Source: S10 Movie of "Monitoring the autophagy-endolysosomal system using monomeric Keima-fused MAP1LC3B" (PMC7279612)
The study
The authors made transgenic mice expressing mKeima-LC3B, the autophagy protein LC3B fused to a pH-sensitive fluorescent protein, and test in the mice and in cultured cells from them whether it can report on the autophagy-endolysosomal system.

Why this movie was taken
It is one of a series of live films in which the culture medium is switched, with or without chloroquine (CQ), a lysosomotropic drug. Mouse embryonic fibroblasts expressing mKeima-LC3B are kept in nutrient-rich medium (DMEM) for 80 s, then the medium is changed to DMEM + 50 µM CQ. Single merged confocal panel, 2 z-planes: green is mKeima excited at 458 nm (neutral pH form), red is mKeima excited at 561 nm (acidic pH form); overlap looks yellow to orange. The caption gives one image every 5 s, though the file's frame count may not match this exactly. The printed clock (min:s) runs from 0 to 05:41.9. Scale bar 20 µm. The medium change is not labelled in the first and last frames.

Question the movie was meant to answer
Does the balance of neutral and acidic mKeima-LC3B signal change after chloroquine is added, and if so, how, how fast and where in the cells?

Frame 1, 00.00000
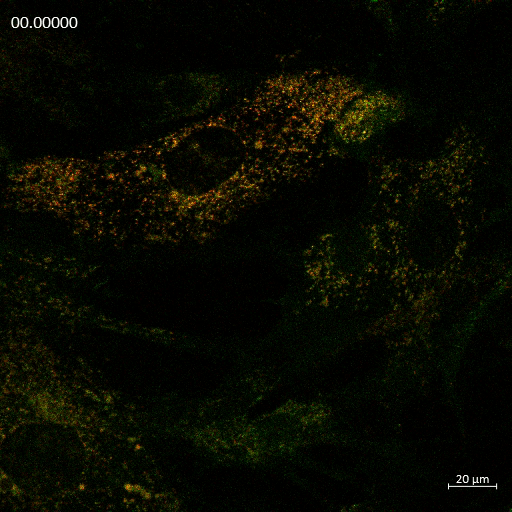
These fibroblasts carry LC3B, which is lipidated onto forming autophagosomes and partly carried into lysosomes when the two fuse. Lysosomal V-ATPase pumps protons to keep the lumen acidic so that hydrolases can digest the cargo. The fused mKeima resists those hydrolases, so in principle it reports neutral LC3B in the cytosol and on young autophagosomes when excited at 458 nm, and LC3B delivered to acidic endolysosomes when excited at 561 nm. Chloroquine, a weak base, crosses membranes uncharged and becomes trapped by protonation in acidic lumens. In other cells it raises lysosomal pH and impairs autophagosome-lysosome fusion, so the test is whether existing acidic puncta turn neutral within minutes, faster than new autophagosomes could plausibly accumulate.

At this point the cells are still in nutrient-rich medium, and they already hold many mKeima-LC3B puncta, consistent with basal autophagy. In the brightest, elongated fibroblast, puncta crowd around a largely dark nucleus and fill both cell ends; many lean toward the acidic form, so acidified compartments are probably abundant. Most give both signals, which could mean intermediate pH, mixed neighbouring vesicles below resolution, or overlap between the two excitation spectra. Neighbouring cells are dimmer and lean more neutral, with a faint cytosolic haze, so each cell must serve as its own baseline.

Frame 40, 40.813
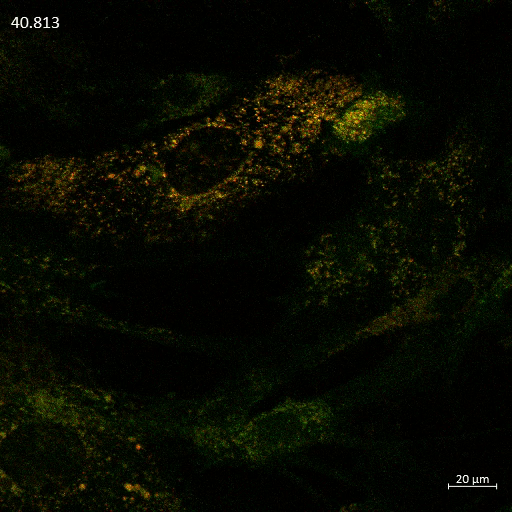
The fibroblasts are still in drug-free medium and seem to hold their basal autophagy steady: V-ATPase pumping probably balances proton leak while LC3B delivery and turnover continue too slowly to register in 40 s. For the first 30 s the elongated cell keeps its acid-leaning puncta around the nucleus and at both ends, and a large vesicle or cluster beside the nucleus stays in place.

By 40.8 s the elongated cell's thin margin has lost many puncta, the compact body at its end is brighter, and a smooth, slender process has come into view among the neighbours. Such simultaneous changes in separate cells, after half a minute of stability, point to a shift in focal plane rather than lysosomes losing acid or LC3B being degraded. The elongated cell's puncta also look slightly less acid-leaning, but without chloroquine this is probably the same sampling effect. A drug response must therefore exceed it, preferably within the same puncta.

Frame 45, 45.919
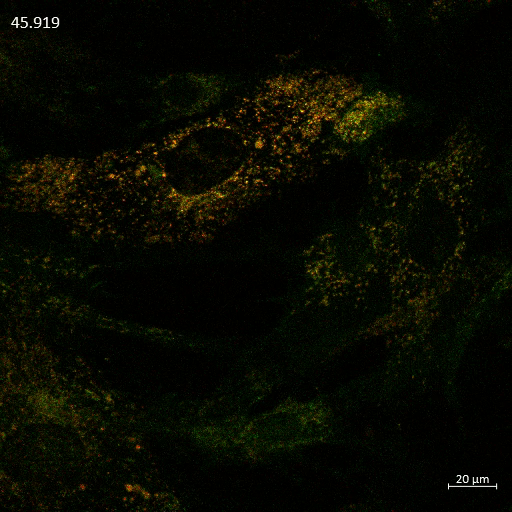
The fibroblasts remain in drug-free medium, and their autophagy-endolysosomal system still appears to be at its basal balance. Within about 5 s the elongated cell's thin margin is again full of acid-leaning mKeima-LC3B puncta, while the smooth process among the neighbours fades and the compact body at the cell's end dims. Forming autophagosomes, fusing them with lysosomes and acidifying them takes minutes, so dozens of acidic puncta could not have been made in this time. They were there all along, and this quick reversal across separate cells strengthens the earlier reading of a focal shift.

The restored plane also cuts through different parts of the neighbour: its puncta now outline a dark oval, probably its nucleus. The large vesicle or cluster beside the elongated cell's nucleus stays in place in both planes, making it a useful landmark for following pH once chloroquine arrives. A real drug effect should persist rather than reverse like this.

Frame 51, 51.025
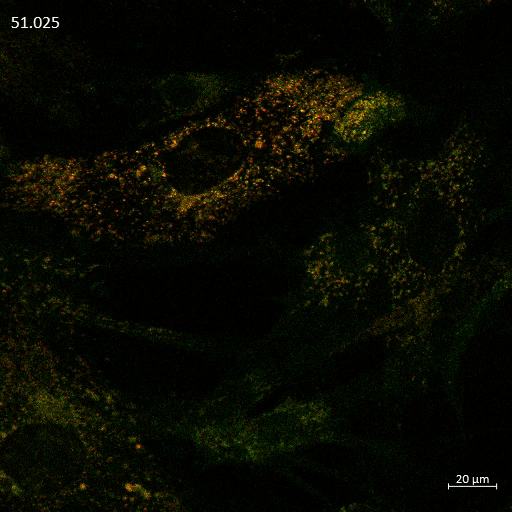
The fibroblasts keep their basal autophagy-endolysosomal balance for another 5 s in drug-free medium. In the elongated cell, the acid-leaning mKeima-LC3B puncta keep nearly the same arrangement around the nucleus and at both ends, so most of these compartments move little on this timescale and the population shows no net gain or loss of acid.

The lower-left neighbour changes slightly: its dark nucleus is better outlined, and some of its large puncta lean less acidic. Meanwhile the landmark vesicle or cluster beside the elongated cell's nucleus leans, if anything, a little more acidic. A shared pH shift should push both cells the same way, so these opposite changes more likely come from a small residual focal drift, vesicles moving between the two excitation scans, or noise. They set the scatter for single puncta: a convincing chloroquine response should move many puncta, in several cells, toward neutral and keep them there.

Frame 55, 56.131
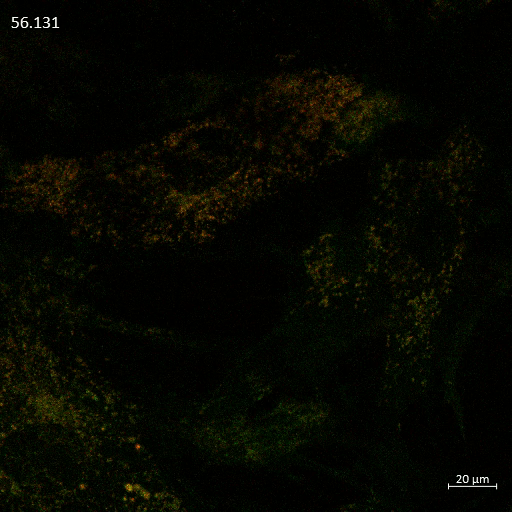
The fibroblasts keep their lysosomal acidity at this moment, although the elongated cell now looks much emptier. Its mKeima-LC3B puncta dim and blur in both excitations together, and the sharp perinuclear rim breaks up, yet their acid lean is unchanged. Loss of lysosomal acid should lower the 561 nm signal relative to the 458 nm signal, so this joint drop is not neutralization. LC3B degradation on this scale would also take far longer than 5 s.

Meanwhile, the right-hand neighbour shows a patch of distinct puncta in its lower lobe, where another cell's smooth process had lain across it, and the lower-left cell loses little brightness. New autophagosomes could not fill that region so quickly, and bleaching would not spare one cell, so the plane has probably moved, opposite to the shift at 40.8 s. In the same study's film of a change to fresh, drug-free medium, both signals also drop together for some seconds without turning neutral. The medium exchange therefore probably begins here, earlier on this clock than the nominal 80 s. The landmark vesicle or cluster is now faint, making it unreliable for tracking pH until focus returns.

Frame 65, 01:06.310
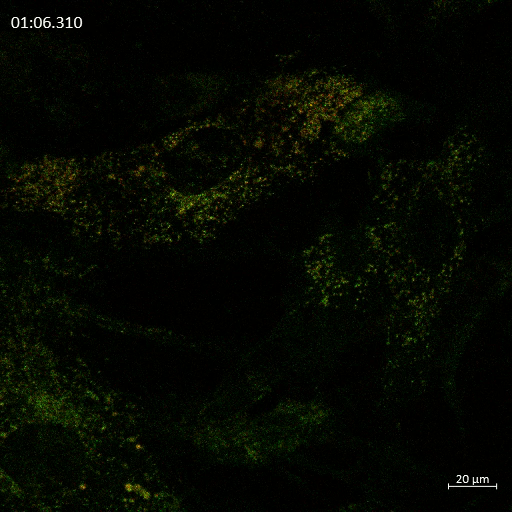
The acidic LC3B compartments lose acid: across several fibroblasts, mKeima-LC3B puncta shift toward neutral within about 10 s while keeping nearly the same arrangement. Between 56 and 61 s the acid-form signal falls while the neutral form hardly changes; by 66 s the neutral form rises. Puncta beside the elongated cell's nucleus go from clearly acid-leaning to slightly neutral-leaning. The right-hand neighbour ends up more neutral, but it also started less acidic, so its relative change is similar. The elongated cell's two ends and a few large puncta in the lower-left cell are further behind, at about equal signals.

New autophagosomes could not appear in place this fast, but a weak base could neutralize existing lumens, because protonated chloroquine consumes luminal protons faster than V-ATPase replaces them. The overall dimming at 56 s has only partly recovered, so brightness alone is ambiguous, but the balance between the two forms did not change with that dimming and changes now. In the same study's change to fresh drug-free medium, a similar dimming recovers without any such shift. The drug has therefore probably reached these cells by 61 s, before the nominal 80 s.

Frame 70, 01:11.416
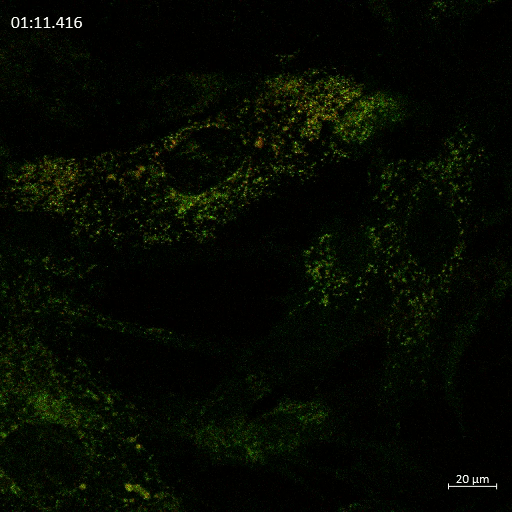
The loss of acid continues and spreads, as expected if a weak base is still entering the lumens faster than V-ATPase can compensate. The elongated cell's two ends, which lagged at 66 s, now shift from acid-leaning toward balanced or neutral mKeima-LC3B. The large puncta in the lower-left cell follow, and puncta in the right-hand neighbour lean further neutral. Most groups keep their places, so existing compartments are probably changing pH rather than being replaced by new autophagosomes.

The landmark vesicle or cluster beside the elongated cell's nucleus resists: it looks more compact and still acid-leaning, as do a few large puncta on the other side of the nucleus. Larger lumens may hold more buffer or take up base more slowly, though sharper focus or non-mKeima autofluorescence could also explain this. Persistence across cells now favours true neutralization over flicker, but the compact body at the cell's end also brightens in the neutral form, so focus may still contribute.

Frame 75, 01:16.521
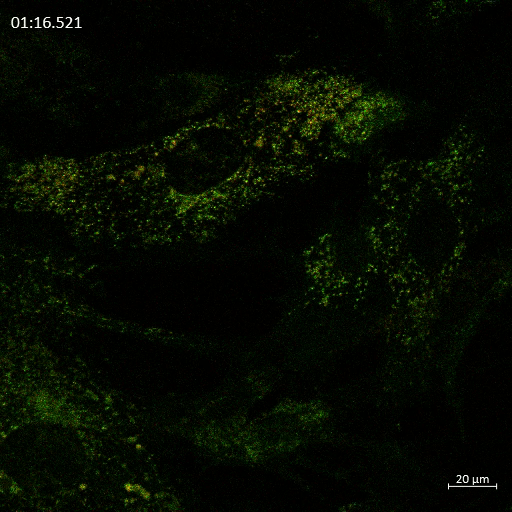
Acid loss now reaches the compartment that had lagged. The landmark vesicle or cluster beside the elongated cell's nucleus keeps its place but turns from acid-leaning to nearly balanced mKeima-LC3B, so my "resists" reading was premature: it was slower, not refractory. A pH-dependent shift also makes stable autofluorescence a less likely source of its signal. Its larger lumen probably holds more buffer, or takes in weak base more slowly, than the small puncta.

Around it, acid-leaning puncta in the nearby cell end thin out further while their arrangement holds, again pointing to a pH change in existing compartments rather than new autophagosomes. The right-hand neighbour, already mostly neutral, changes little, as if near a plateau. The elongated cell's opposite end and a few large puncta there and in the lower-left cell keep some acid-form signal, so neutralization is uneven. The trend has now lasted about 15 s, unlike the earlier focal reversals, but it still precedes the nominal 80 s switch.

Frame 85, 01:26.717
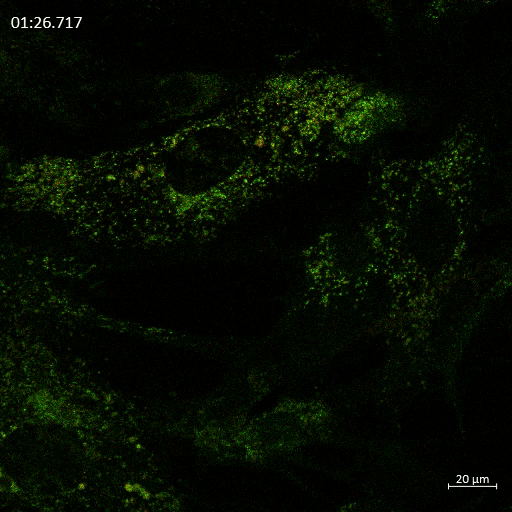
The small LC3B-containing compartments keep losing acid, probably because weak base is still trapping luminal protons faster than V-ATPase replaces them. At both ends of the elongated cell, acid-leaning mKeima-LC3B puncta turn mostly neutral, chiefly in the first 5 s and more gently by 86 s. Their neutral-form signal brightens as the acid form fades, which bleaching alone would not explain, and the groups and nuclear outline largely stay in place.

The landmark beside the elongated cell's nucleus stalls at about equal signals from 76 to 87 s, while the puncta around it move on to roughly half as much acid-form as neutral-form signal, so it now stands out as relatively acid-leaning. It may be a strongly buffered lysosome, or partly autofluorescent. The large puncta in the lower-left cell become more neutral, while the right-hand neighbour barely changes, consistent with its near-plateau.

The shift passes the nominal 80 s switch without a visible new step, which fits a medium change earlier on this clock, at the disturbance around 56 s.

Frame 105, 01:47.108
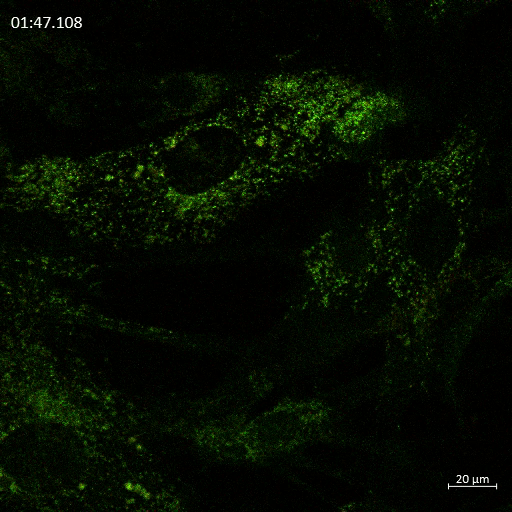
The slow, large compartments now lose acid too, so neutralization reaches nearly the whole visible LC3B-positive population. The landmark beside the elongated cell's nucleus leaves its near-balanced state by 92 s: its acid-to-neutral signal ratio falls from about 0.95 at 87 s to 0.64 at 97 s and 0.57 at 107 s, without moving or visibly swelling. Its neutral-form mKeima-LC3B signal brightens by about half while the acid form falls slightly, so most of its signal is probably pH-sensitive mKeima, which weakens my autofluorescence suggestion. Its delay fits a lumen with more buffer or slower base entry, though the frames cannot separate these.

Small puncta at both ends of the elongated cell lose the last of their lag and reach the same balance as those around the nucleus, and the large puncta in the lower-left cell drift the same way. The right-hand neighbour hardly changes, consistent with its plateau. The puncta keep their overall arrangement, again pointing to a pH change inside existing compartments, with V-ATPase showing no sign of restoring acidity.

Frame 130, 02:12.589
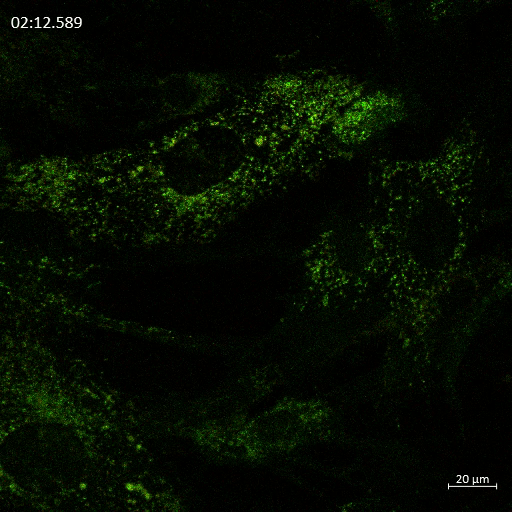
The acid compartments have reached a plateau: mKeima-LC3B stays in its neutral-leaning state across the visible fibroblasts for 25 s, with no further clear shift and no re-acidification. Weak-base entry and luminal proton trapping probably now balance V-ATPase pumping at a higher pH, so pumping continues without restoring the gradient. The right-hand neighbour levelled off earlier, and the elongated cell and the large puncta in the lower-left cell have now joined it.

The landmark beside the elongated cell's nucleus settles with an acid-to-neutral ratio of 0.5-0.6, only slightly above the roughly 0.5 of the small puncta around it. The laggard has therefore nearly reached the common endpoint. The acid-form signal left in all of them could be some retained acid, or simply neutral mKeima's weak 561 nm excitation.

Small puncta shuffle locally, but their number and size show no clear rise. Chloroquine can swell lysosomes and block autophagosome fusion in other cells, but neither effect is evident here yet; the response so far is a change in luminal pH.

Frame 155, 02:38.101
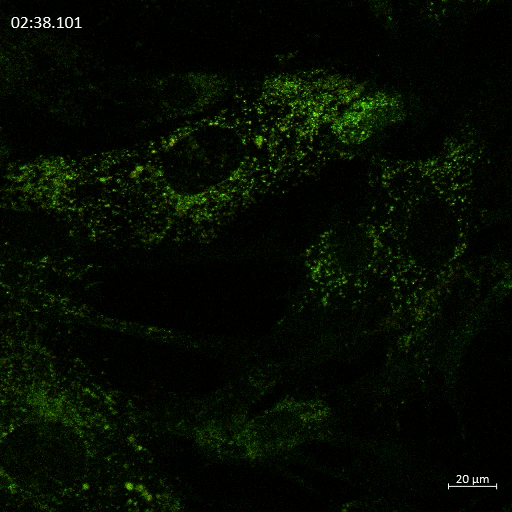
The neutralized state holds for another 25 s. mKeima-LC3B stays neutral-leaning in all the visible fibroblasts, and neither the small puncta at the elongated cell's ends nor those in the right-hand neighbour regain an acid lean. V-ATPase therefore shows no sign of rebuilding the proton gradient, probably because chloroquine in the medium keeps supplying base to the lumens.

The landmark beside the elongated cell's nucleus stays in place with its mixed signal. The lack of further drift suggests that it has settled near its own endpoint rather than still slowly losing acid, though residual acidity and background 561 nm excitation remain indistinguishable.

In the lower-left cell, the large neutralized compartments look more separate, and one drifts about a micrometre. Trapped chloroquine can swell lysosomes osmotically in other cells, but these keep the same size, so local movement explains the change better than swelling. Elsewhere the puncta only shuffle locally, without clearly growing or multiplying, so there is still no visible evidence that autophagosomes are accumulating.

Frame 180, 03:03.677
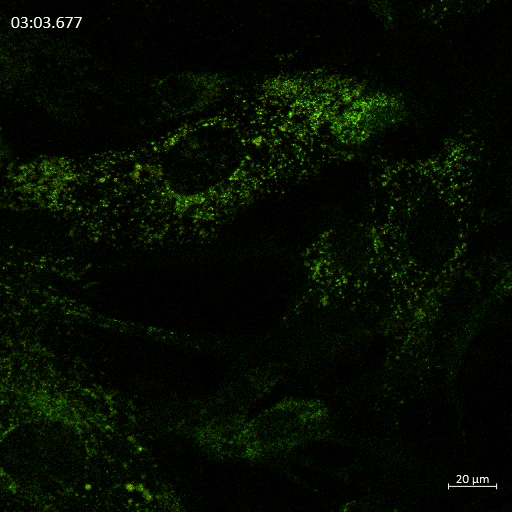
The LC3B-positive compartments stay neutralized for another 25 s, so at least 75 s have passed without V-ATPase visibly restoring the proton gradient. mKeima-LC3B remains neutral-leaning in every visible fibroblast. Around 168 s some puncta in the elongated cell look slightly more acid-leaning, but this is no larger than frame-to-frame scatter and does not build into recovery. Sustained base trapping by chloroquine would explain such a stable balance.

The landmark beside the elongated cell's nucleus keeps its place and mixed signal, which supports a settled endpoint. The lower-left cell's large compartments shift slightly but do not enlarge, so the swelling I raised at 158 s gains no support. In the elongated cell, puncta line up more sharply along one side of the nucleus, while a dim neighbour now shows a dark oval, probably its nucleus. Slow focal drift probably explains both better than new autophagosomes, and puncta show no clear general increase.

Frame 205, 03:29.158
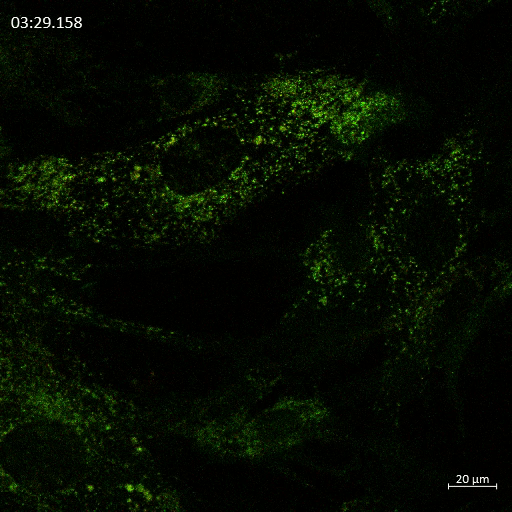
The LC3B-positive compartments hold their higher pH for another 25 s, so the plateau has now lasted about 100 s with no sustained re-acidification. mKeima-LC3B stays neutral-leaning in the elongated cell, the right-hand neighbour and the lower-left cell. Continued base trapping by chloroquine probably still offsets V-ATPase pumping, although the frames do not show whether the pump's own activity has changed.

The landmark beside the elongated cell's nucleus keeps its place and mixed signal, and the lower-left cell's large compartments neither grow nor merge, so swelling remains unsupported. The row of puncta along the elongated cell's nucleus breaks into separate spots while the dim neighbour's nuclear outline softens, which fits local vesicle movement and slight focal drift better than LC3B turnover. Puncta do not clearly multiply. If chloroquine is blocking autophagosome clearance, too few have accumulated to show yet; the visible response remains neutralization of existing compartments.

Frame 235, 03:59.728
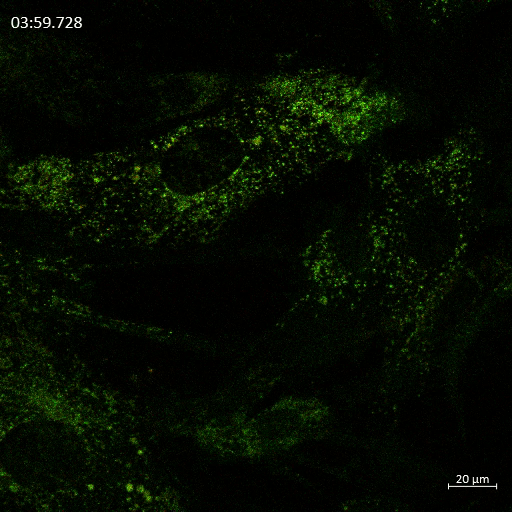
The LC3B-positive compartments stay at their raised pH for another 30 s, so the plateau now spans about 130 s. mKeima-LC3B remains neutral-leaning in the elongated cell, the right-hand neighbour and the lower-left cell. A few puncta at the elongated cell's far end and beside its nucleus look slightly more mixed by 240 s, but this is within earlier scatter and does not amount to V-ATPase restoring the gradient. The landmark keeps its place and mixed signal.

The signal along one side of the elongated cell's nucleus gradually joins into a thin, nearly continuous rim, while the dim neighbour's nuclear outline fades further. Slow focal drift toward the nucleus's widest level probably explains both, though vesicles could also be packing against the nuclear envelope. The lower-left cell's large compartments stay separate without growing, and puncta do not clearly multiply, so neither swelling nor blocked autophagosome clearance is visible yet.

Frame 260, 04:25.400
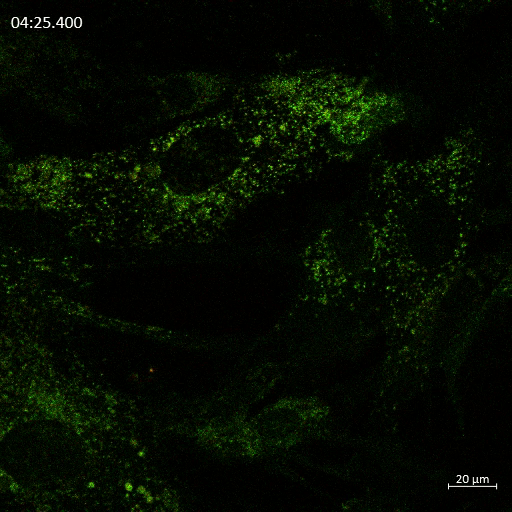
The LC3B-positive compartments stay at their raised pH, extending the plateau to about 155 s. mKeima-LC3B remains neutral-leaning across the visible fibroblasts, with no sustained re-acidification, as expected if chloroquine in the medium keeps resupplying base against V-ATPase. The landmark keeps its place and looks, if anything, slightly more neutral, within earlier scatter. A cluster at the nucleus's opposite end still gives a mixed signal. A tiny spot between the cells remains clearly acid-leaning, showing that 561 nm excitation is still detected; it could be debris or autofluorescence, so it says little about cellular pH.

The thin rim along the elongated cell's nucleus loosens into separate puncta by 265 s. This reversal weakens the idea of stable packing against the nuclear envelope and fits slight focal drift or local vesicle movement. The lower-left cell's large compartments shift slightly without clear growth, and puncta do not clearly multiply, so swelling and autophagosome accumulation remain unsupported.

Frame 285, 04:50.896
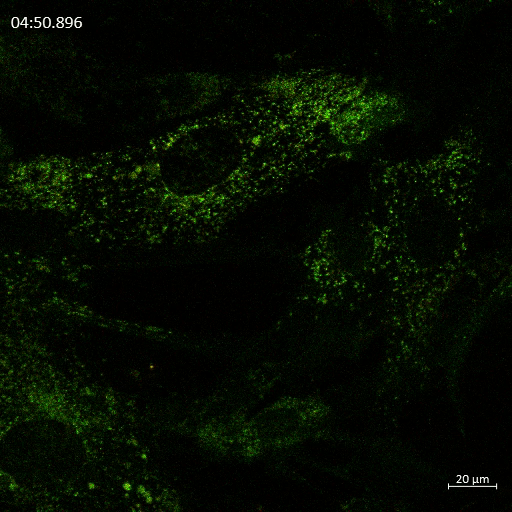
The LC3B-positive compartments remain neutralized for another 25 s, extending the plateau to about 180 s. mKeima-LC3B stays neutral-leaning across the visible fibroblasts, and the landmark and the cluster at the nucleus's opposite end keep their places without regaining an acid lean. V-ATPase therefore shows no sign of outrunning base entry, as expected while chloroquine remains in the medium. The tiny spot between the cells looks less acid-leaning by 291 s but fluctuates on the way, so it remains a poor pH reference.

By about 275 s, the puncta along the elongated cell's nucleus again form a thin, nearly continuous rim, reversing the loosening seen at 265 s. This back-and-forth supports slight focal drift or local vesicle movement over lasting attachment to the nuclear envelope. The lower-left cell's large compartments shift without clearly growing, and puncta do not clearly multiply, so swelling and blocked autophagosome clearance remain unsupported.

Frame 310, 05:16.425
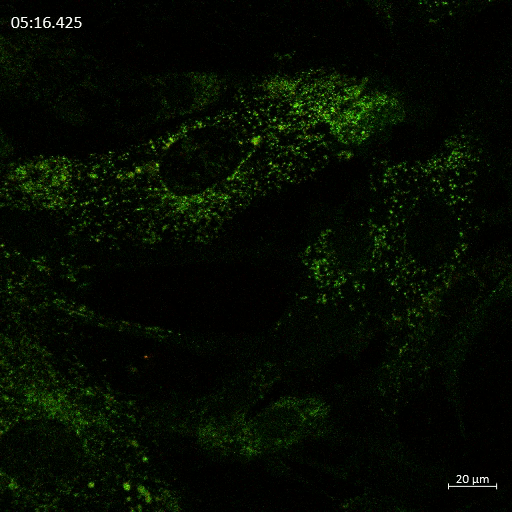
The LC3B-positive compartments stay at their raised pH for another 25 s, extending the plateau to about 205 s. mKeima-LC3B remains neutral-leaning in the elongated cell, the right-hand neighbour and the lower-left cell, so any V-ATPase pumping still gains no visible ground against the base that chloroquine probably keeps supplying. The landmark and the cluster at the nucleus's opposite end look slightly brighter and more mixed by 316 s, but the small puncta around them do not follow. This single late change is within earlier scatter, so it is not recovery.

The thin rim along the elongated cell's nucleus persists with small breaks, consistent with slight focal drift or local vesicle movement. The tiny acid-leaning spot between the cells has moved a few micrometres, so it could be drifting debris or a mobile vesicle in a dim process. The lower-left cell's large compartments keep their size and puncta do not clearly multiply: more than three minutes into the pH response, swelling and blocked autophagosome clearance remain unsupported.

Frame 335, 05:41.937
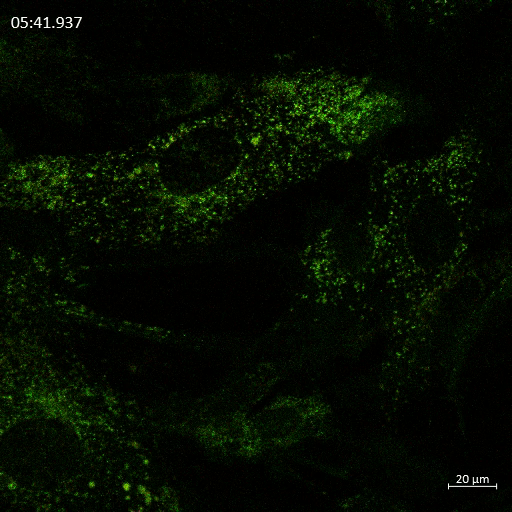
The LC3B-positive compartments end the movie still at their raised pH, a plateau of about 230 s. mKeima-LC3B stays neutral-leaning in all the visible fibroblasts, and the landmark and the large lower-left compartments keep their places and mixed signals without clear growth. The elongated cell's nuclear rim loosens into separate puncta from about 322 s, while the nuclei of the lower-left and right-hand cells become better outlined, as slight focal drift would produce. The tiny acid-leaning spot between the cells fades from view, so it says nothing about recovery.

Taken together, the acid-to-neutral shift began between 56 and 61 s, was about 90% complete by 87 s and essentially complete by 107 s, and occurred within existing puncta throughout the cells, with large compartments lagging. Chloroquine's proton trapping probably explains it, with V-ATPase unable to restore the gradient. The shift directly follows the general dimming at 56 s, which probably marks the medium change itself, so the nominal 80 s does not match this clock. In the same study's film with fresh medium but no drug, a similar dimming brings no neutral shift, which points to the drug rather than the exchange. Blocked autophagosome clearance and swelling never become evident here.

